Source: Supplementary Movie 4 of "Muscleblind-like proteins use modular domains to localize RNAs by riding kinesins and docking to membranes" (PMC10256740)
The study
The authors ask how MBNL proteins localize RNAs in cells, and what their separate parts do: the zinc fingers, the linker encoded by exon 3 and the unstructured C-terminal tail.

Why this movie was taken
To compare the behaviour of RNA granules carrying different MBNL1 parts. Live mouse C2C12 myoblasts express a reporter RNA with 45 MS2 hairpins, bound by MS2 coat protein fused to HaloTag (MCP-Halo, JF646 dye) and to MBNL1. All versions are RIM mutants, whose zinc fingers cannot bind RNA, so the reporter is held only through MCP. Rows, top to bottom: full-length; ΔC (no C-terminal tail); Δ3,ΔC (no exon 3 and no tail). Left: MCP-Halo signal, shown dark on white. Right: TrackMate particle tracks of the same field, in many colours to tell tracks apart. Imaging was at 10 frames per second for 60 s; playback is 60 frames per second. No clock is printed, and whether the file covers the full minute is not stated. Scale bars 5 µm.

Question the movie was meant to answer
How do the particles move in each row, and does movement differ between the MBNL1 versions?

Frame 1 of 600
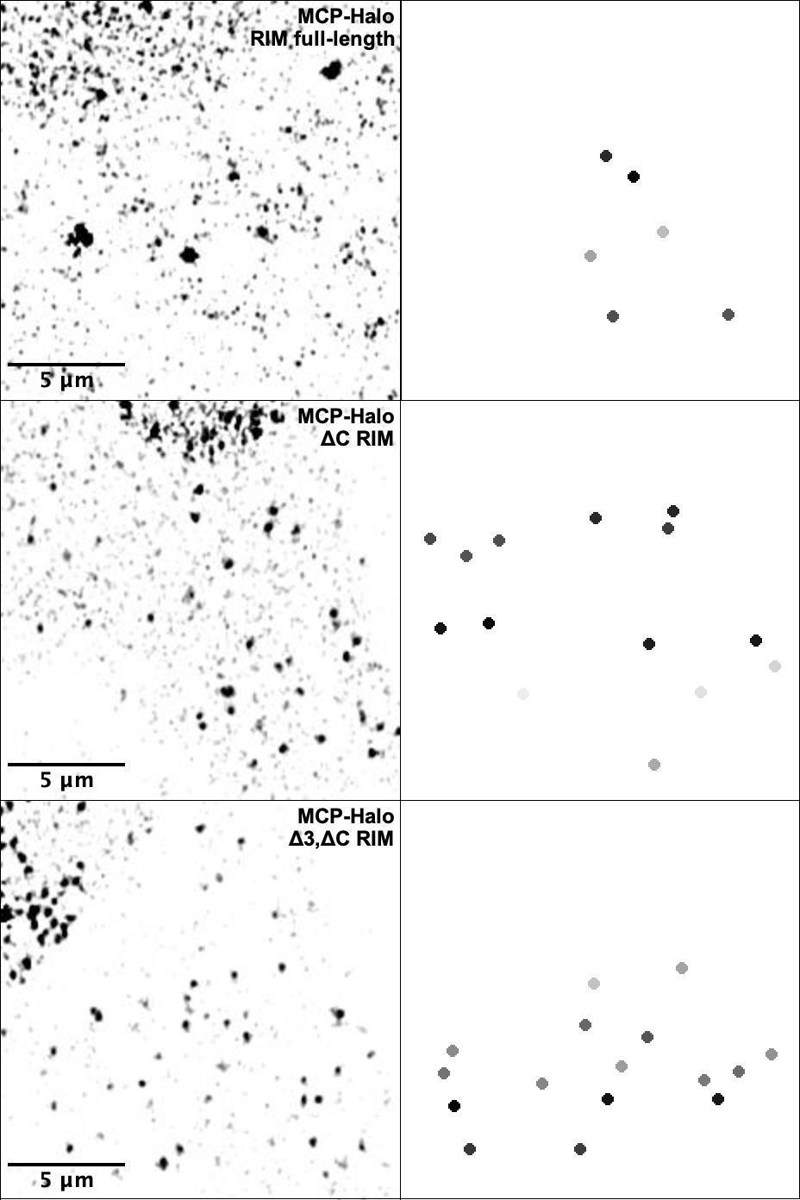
MBNL1 normally grips RNA with its zinc fingers, and in other work it steers splicing in the nucleus and helps place mRNAs in the cytoplasm. Here the RIM mutations disable that grip, so MCP tethers MBNL1 to the reporter's 45 MS2 hairpins. Each myoblast therefore tests what the rest of the protein, the exon 3 linker and the disordered tail, does to an RNA it carries. A granule could diffuse, be held by membrane or cytoskeleton, or ride a motor along microtubules, and a minute at 10 frames per second should separate these behaviours.

At the start, full-length MBNL1 sits in a few irregular clusters up to about 1 µm across among many small puncta, suggesting that several RNA–protein particles have coalesced or gathered at one site. Without the tail, and without exon 3 as well, the larger particles are mostly compact, separate spots of roughly half a micron or less. In the study's control cells, MCP-Halo alone or with just the tail forms bright granules almost only when the reporter is present, so the brighter spots probably contain RNA, though how many copies is unknown. The crowded, round-edged patch at one side of each field is probably the nucleus, which is also the brightest region in those controls.

The tracks are still only starting points, so motion cannot yet be compared. Each row also shows just one field, whose expression level may differ.

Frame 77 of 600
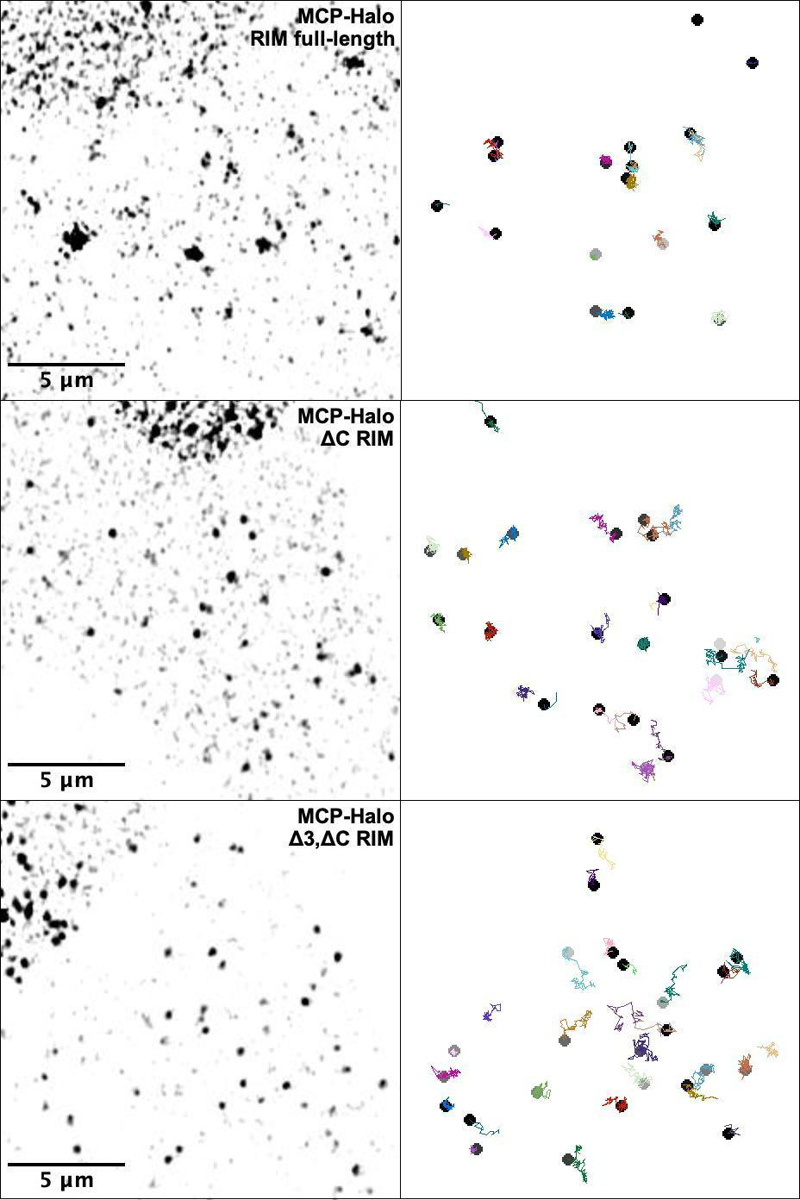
Over roughly the first 7.6 s, the RNA–protein particles begin to differ in how freely they explore the cytoplasm. Three of the four large full-length MBNL1 clusters end within about 0.5 µm of where they began, and most tracks in that row are knots under 1 µm across, which suggests tethering, although greater size alone would also slow them. The fourth, lying apart near the field's edge, holds for about 3 s, then elongates and creeps about 1 µm away from the nuclear patch at roughly 0.25 µm/s, so a large assembly can be moved or can slip.

ΔC particles are mixed: some jitter in place, while others wander 1–2 µm. Without exon 3 as well, more particles leave long, repeatedly turning paths, some reaching about 2 µm, though tight knots remain. Such turning looks diffusive rather than motor-driven.

One ΔC particle is an exception. It enters from the edge of the field, covers about 1 µm fairly straight in little over a second, then stays within a small patch for about 5 s. That speed fits a brief motor run followed by anchoring, but a single run could be chance.

The tail and exon 3 linker may therefore both help hold RNA in place, probably through cytoskeletal or membrane contacts not labelled here.

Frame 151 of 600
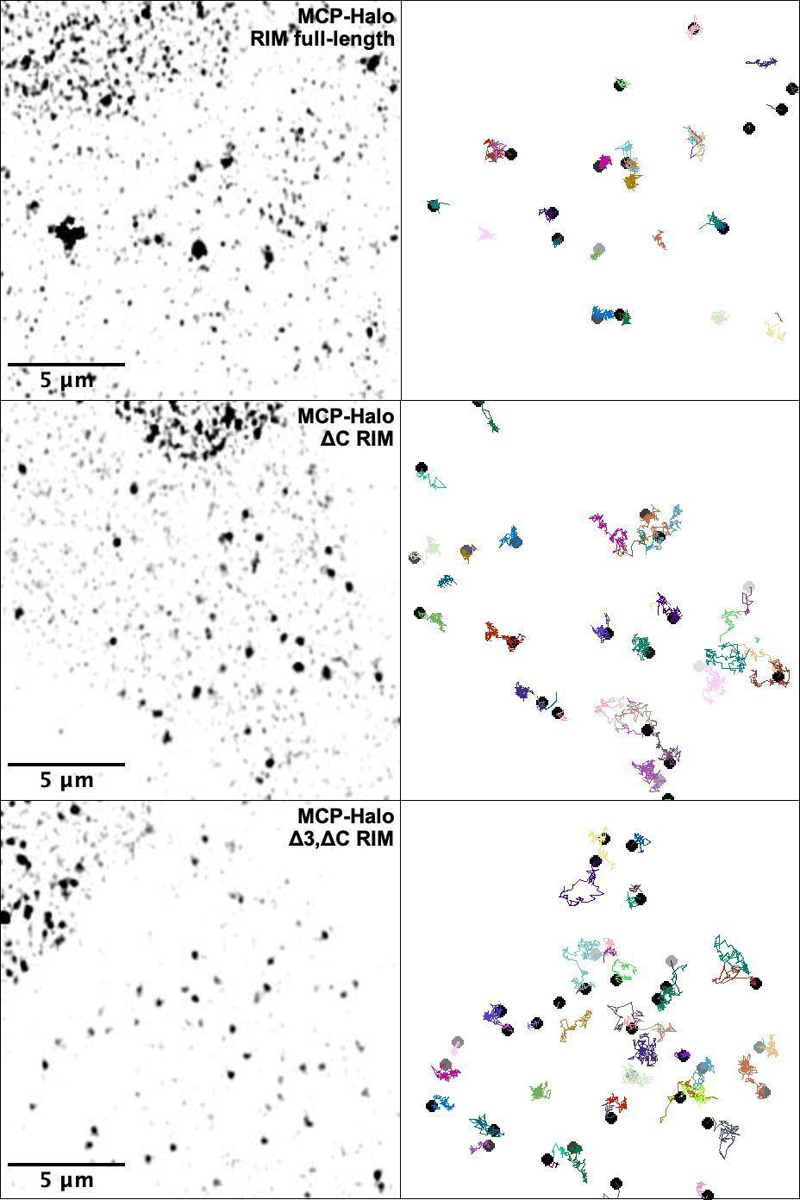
The contrast holds at about 15 s, but retention now looks intermittent rather than permanent. Full-length MBNL1 still keeps most particles in knots of about 1 µm or less, and the large clusters mostly persist in place while their outlines change; the largest shifts about 0.3 µm only in the last 3 s. The cluster creeping near the field's edge covers another 0.5 µm along the same narrow line in about 1.5 s, then holds within about 0.2 µm for 6 s. It is as large as clusters that have stayed put, so assembly size alone neither prevents movement nor explains the stop; a contact that slipped and caught again would fit.

ΔC particles also switch state. One jitters in a tight knot, moves about 1 µm and jitters again, as if released and recaptured, although crossing between crowded pockets could look the same. The earlier fast ΔC particle appears to retrace its path to the field's edge, which weakens my motor-run-then-anchoring reading.

Without exon 3 as well, more tracks open into loops about 2 µm across that double back, supporting diffusion. Compact knots remain, so some RNA is probably held by its own partners or by crowding.

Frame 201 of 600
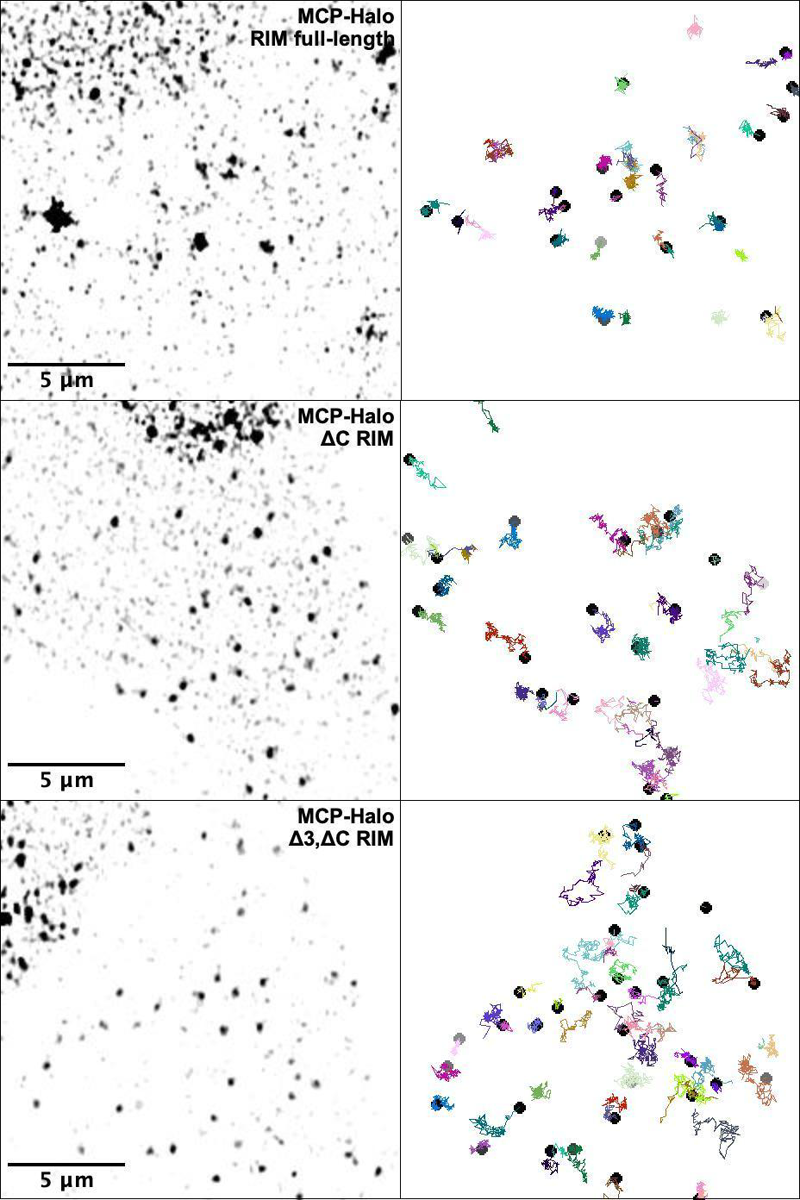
Between 15 and 20 s, even the full-length MBNL1 assemblies prove movable. The largest cluster creeps another 0.8 µm away from its earlier knot at roughly 0.15 µm/s. The cluster near the field's edge, which had been held for about 6 s, moves again: it covers about 0.8 µm in 2 s, heading out of the field, then stops. Two neighbouring clusters shift only 0.3–0.4 µm. Part of the motion is shared in direction, so local flow of a common scaffold is my first guess, but the two farthest-moving clusters diverge by roughly a right angle, which fits separate tethers slipping or slow motor pulling better. Whole-field drift fits poorly.

ΔC particles give more support to release and recapture: one apparently hops about 1 µm in under 2 s, then lingers near its new site, although tracking could have joined two neighbours.

Without exon 3 as well, one particle leaves its knot and ends over 1 µm away, and other loops widen. Several tracks no longer have a particle at their end, probably because mobile granules leave the focal plane, which would shorten the longest excursions.

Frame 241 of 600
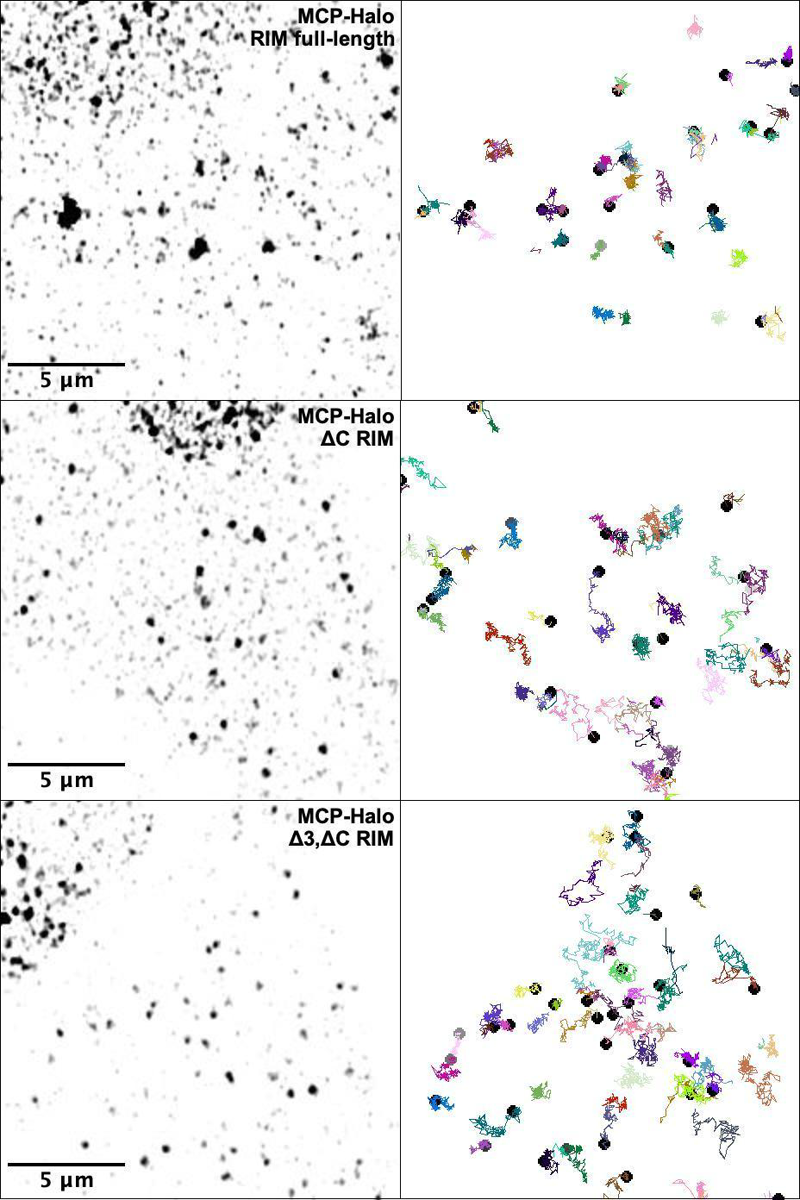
Between about 20 and 24 s, the full-length MBNL1 assemblies move more independently than my shared-scaffold guess predicted. The largest cluster creeps another 0.5 µm, at roughly 0.1 µm/s, while its nearest large neighbours shift little, so local flow of a common scaffold now looks less likely. Its own tether yielding or slow pulling would fit better. The cluster's outline opens and closes between frames as it moves, probably because it is a loose group of particles, though its parts are too close to resolve.

One ΔC particle repeats the hop-and-pause pattern: it covers about 1.5 µm in roughly the first 2 s, then stays near its endpoint. A brief motor run or release and recapture would both fit; another ΔC particle wanders a similar distance along a turning path.

Without exon 3 as well, some particles still wander, but one at the end of a wide excursion barely moves throughout the interval. Removing both regions therefore does not abolish retention; the RNA's other partners or local crowding probably contribute.

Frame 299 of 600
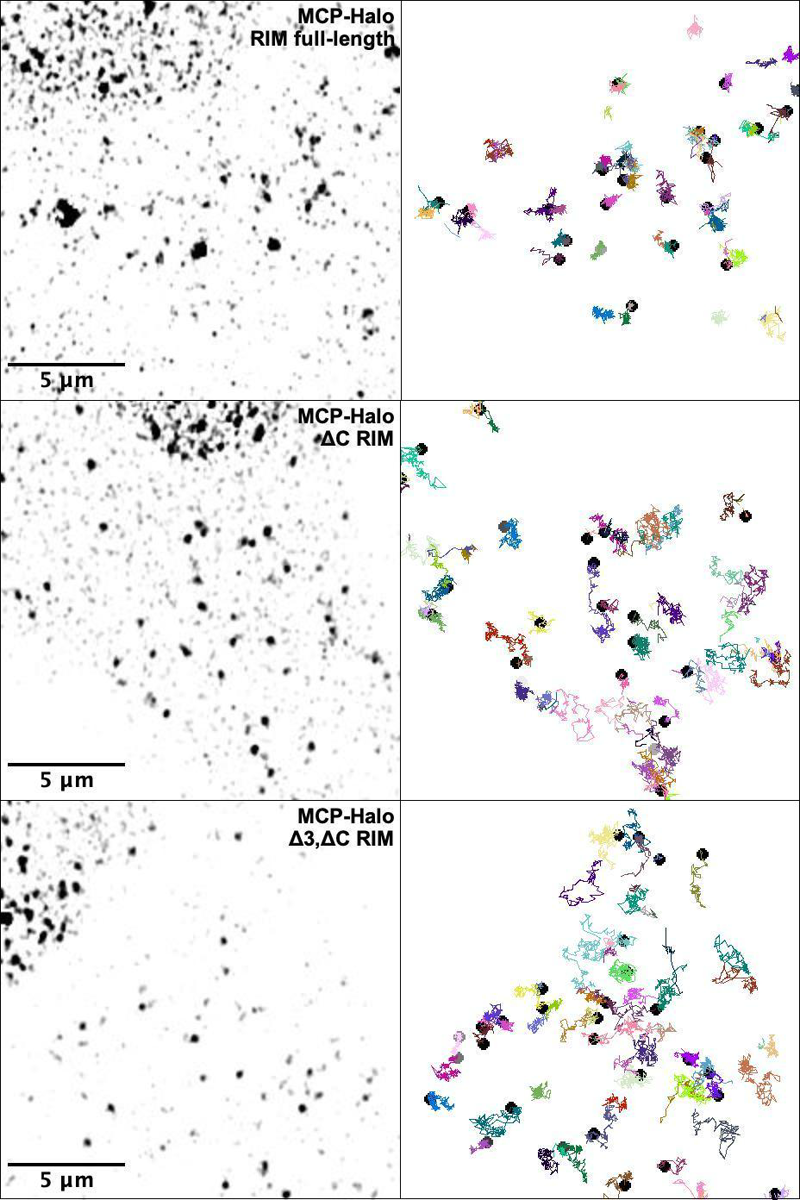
Between about 24 and 30 s, retention shows itself as a state that particles enter and leave. The largest full-length MBNL1 cluster, which had been creeping, now stalls within about 0.2 µm, while its lobes and gaps keep changing. Stop-and-start movement argues against steady pulling and fits a tether that slips and catches again, probably to unlabelled cytoskeleton or membrane. Even here retention is not uniform: beside a group of small puncta, a new open track spans roughly 1 µm.

The ΔC particle that hopped earlier stays near its endpoint, so it has now been held for several seconds.

Without exon 3 as well, one particle jitters in a compact knot until about 26 s, then moves roughly 1.5 µm in 4 s, mostly in one direction but in uneven steps. Release followed by diffusion could explain this; a motor cannot be excluded. The particle that had been held at the end of a wide excursion is no longer tracked, so its hold may have ended or it may have left focus.

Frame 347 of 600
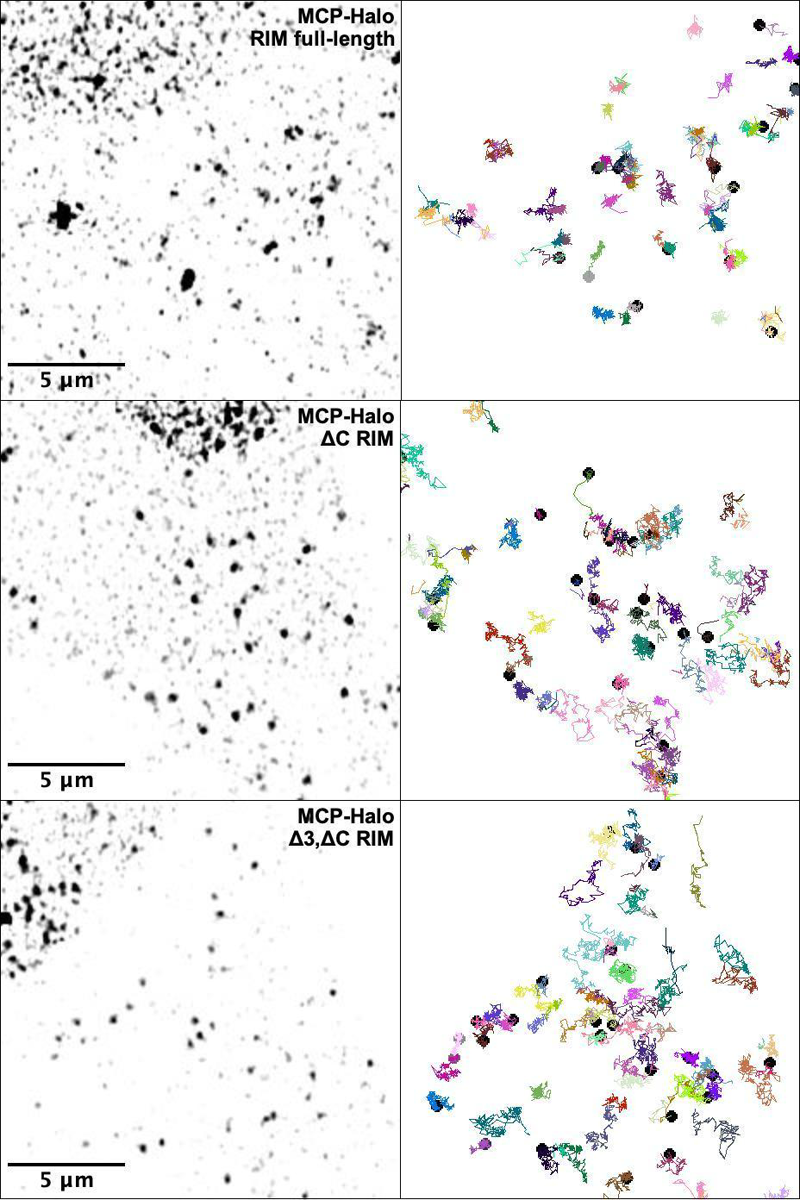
Some particles now make fast runs that look like active transport, in rows with and without the tail. A large full-length MBNL1 cluster stays put until about 32 s, then moves roughly 1.2 µm in 2.4 s and elongates along its direction of travel. It had shifted only about 0.3 µm or less in each earlier interval, so its own jitter cannot explain this, and the largest cluster barely shifts, so it is not field drift or shared flow; a motor pulling against a tether would fit.

A ΔC particle makes the clearest small-particle run: at about 31.5–32.5 s it sweeps along a smooth arc of roughly 2 µm in under a second, toward the probable nucleus, then sits at its endpoint, some 0.7 µm short of the nuclear edge, for over 2 s. Dynein carrying it along a curved microtubule is my guess, since neither is labelled; a freely diffusing particle could occasionally do the same.

Without exon 3 as well, the particle that left its knot at about 26 s goes on more than 1 µm in the same direction within half a second, and its track ends a second later. Directed transport is possible, but the particle dims at that point, so the last links are uncertain and diffusion remains open. The tail and exon 3 may therefore be dispensable for occasional fast runs, perhaps because the RNA recruits other adaptors.

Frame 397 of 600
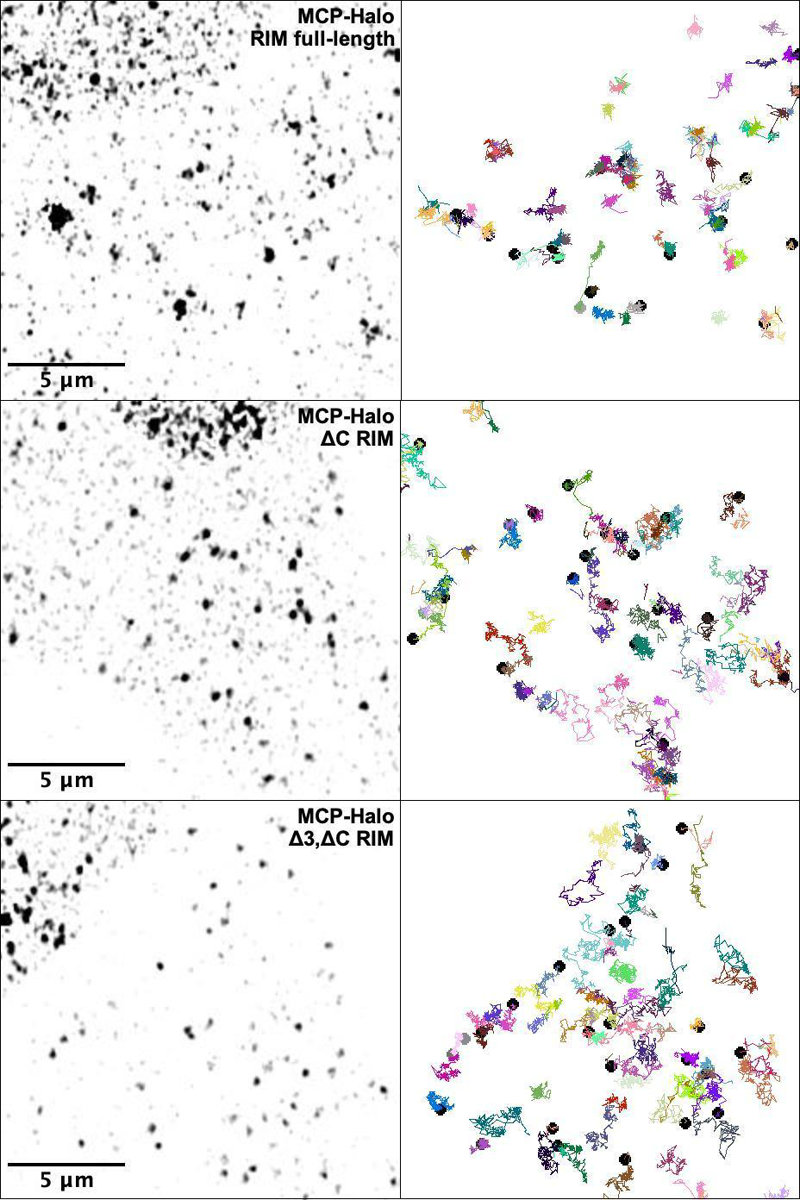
Transport now gives way to arrest in the full-length row. The cluster that had started moving covers roughly another 1 µm along the same line, away from the crowded patch, within about 0.8 s. It then stays within about 0.3 µm for over 4 s, and its elongated shape breaks into a lobed group. This run-then-stop fits a motor stretching a loose assembly until it stalls or detaches and the assembly is recaptured. The largest cluster barely moves, but a small full-length punctum wanders about 1 µm, so not every particle is held.

The ΔC particle that made the arcing run holds for about a second more, then shifts nearly 1 µm in small, uneven steps, no longer toward the patch. Its anchoring was therefore brief, and my picture of delivery by dynein is weaker; slipping, diffusion or a reversal would fit.

Without exon 3 as well, some particles wander about 1 µm while one remains in its compact knot, so mobility there is still mixed.

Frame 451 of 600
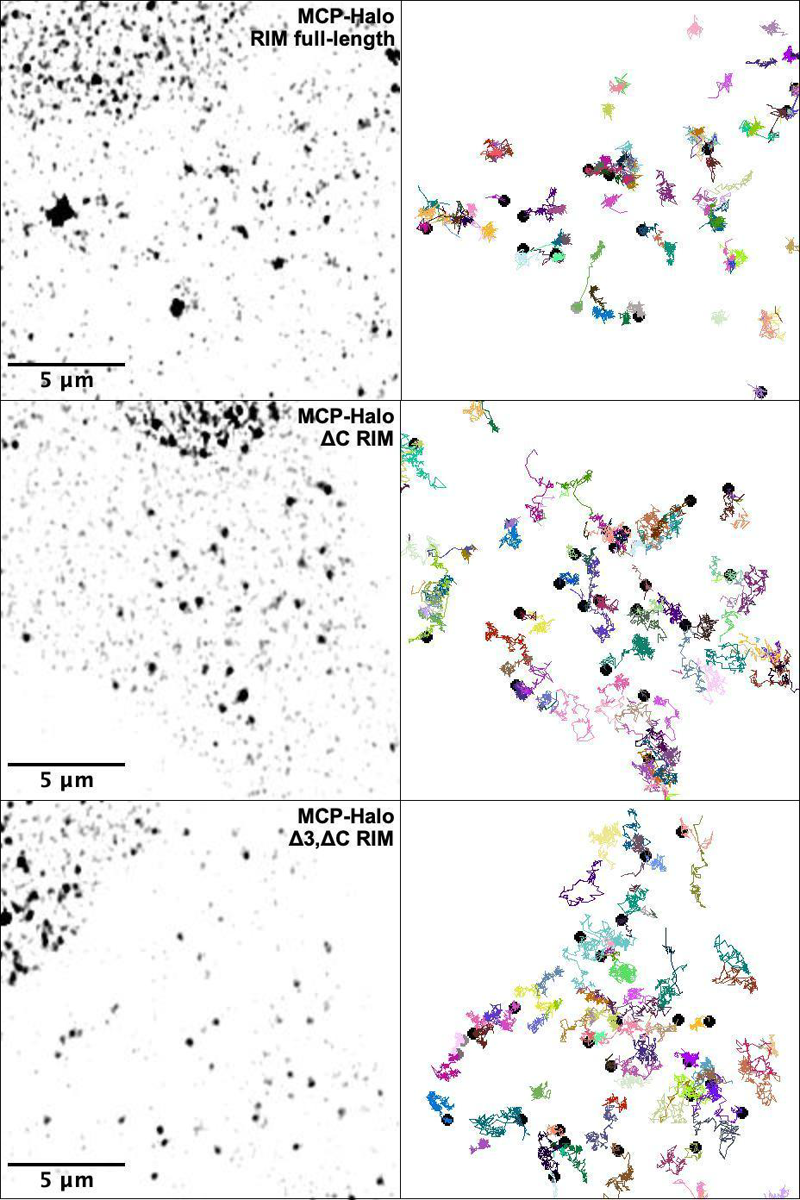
Full-length MBNL1 still holds its large assemblies. The cluster that ran and stopped has now stayed within about 0.3 µm for nearly 10 s, which supports recapture rather than a pause in transport. Its outline alternates between lobed and compact, so its particles probably rearrange while the group stays held. A neighbouring cluster drifts only about 0.4 µm. A looser group near the field edge thins into a few puncta, either dispersing or leaving focus.

One ΔC particle leaves its knot, moves about 1 µm to beside the earlier arc-running particle, then leaves a hooked track of about 1 µm in the last second, bending toward the crowded patch before tracking ends. Another short motor run is possible, but two particles this close could have exchanged identities.

Without exon 3 as well, one particle apparently ends about 1.5 µm from its start within already explored territory, as diffusion would predict, while another keeps to its knot throughout.

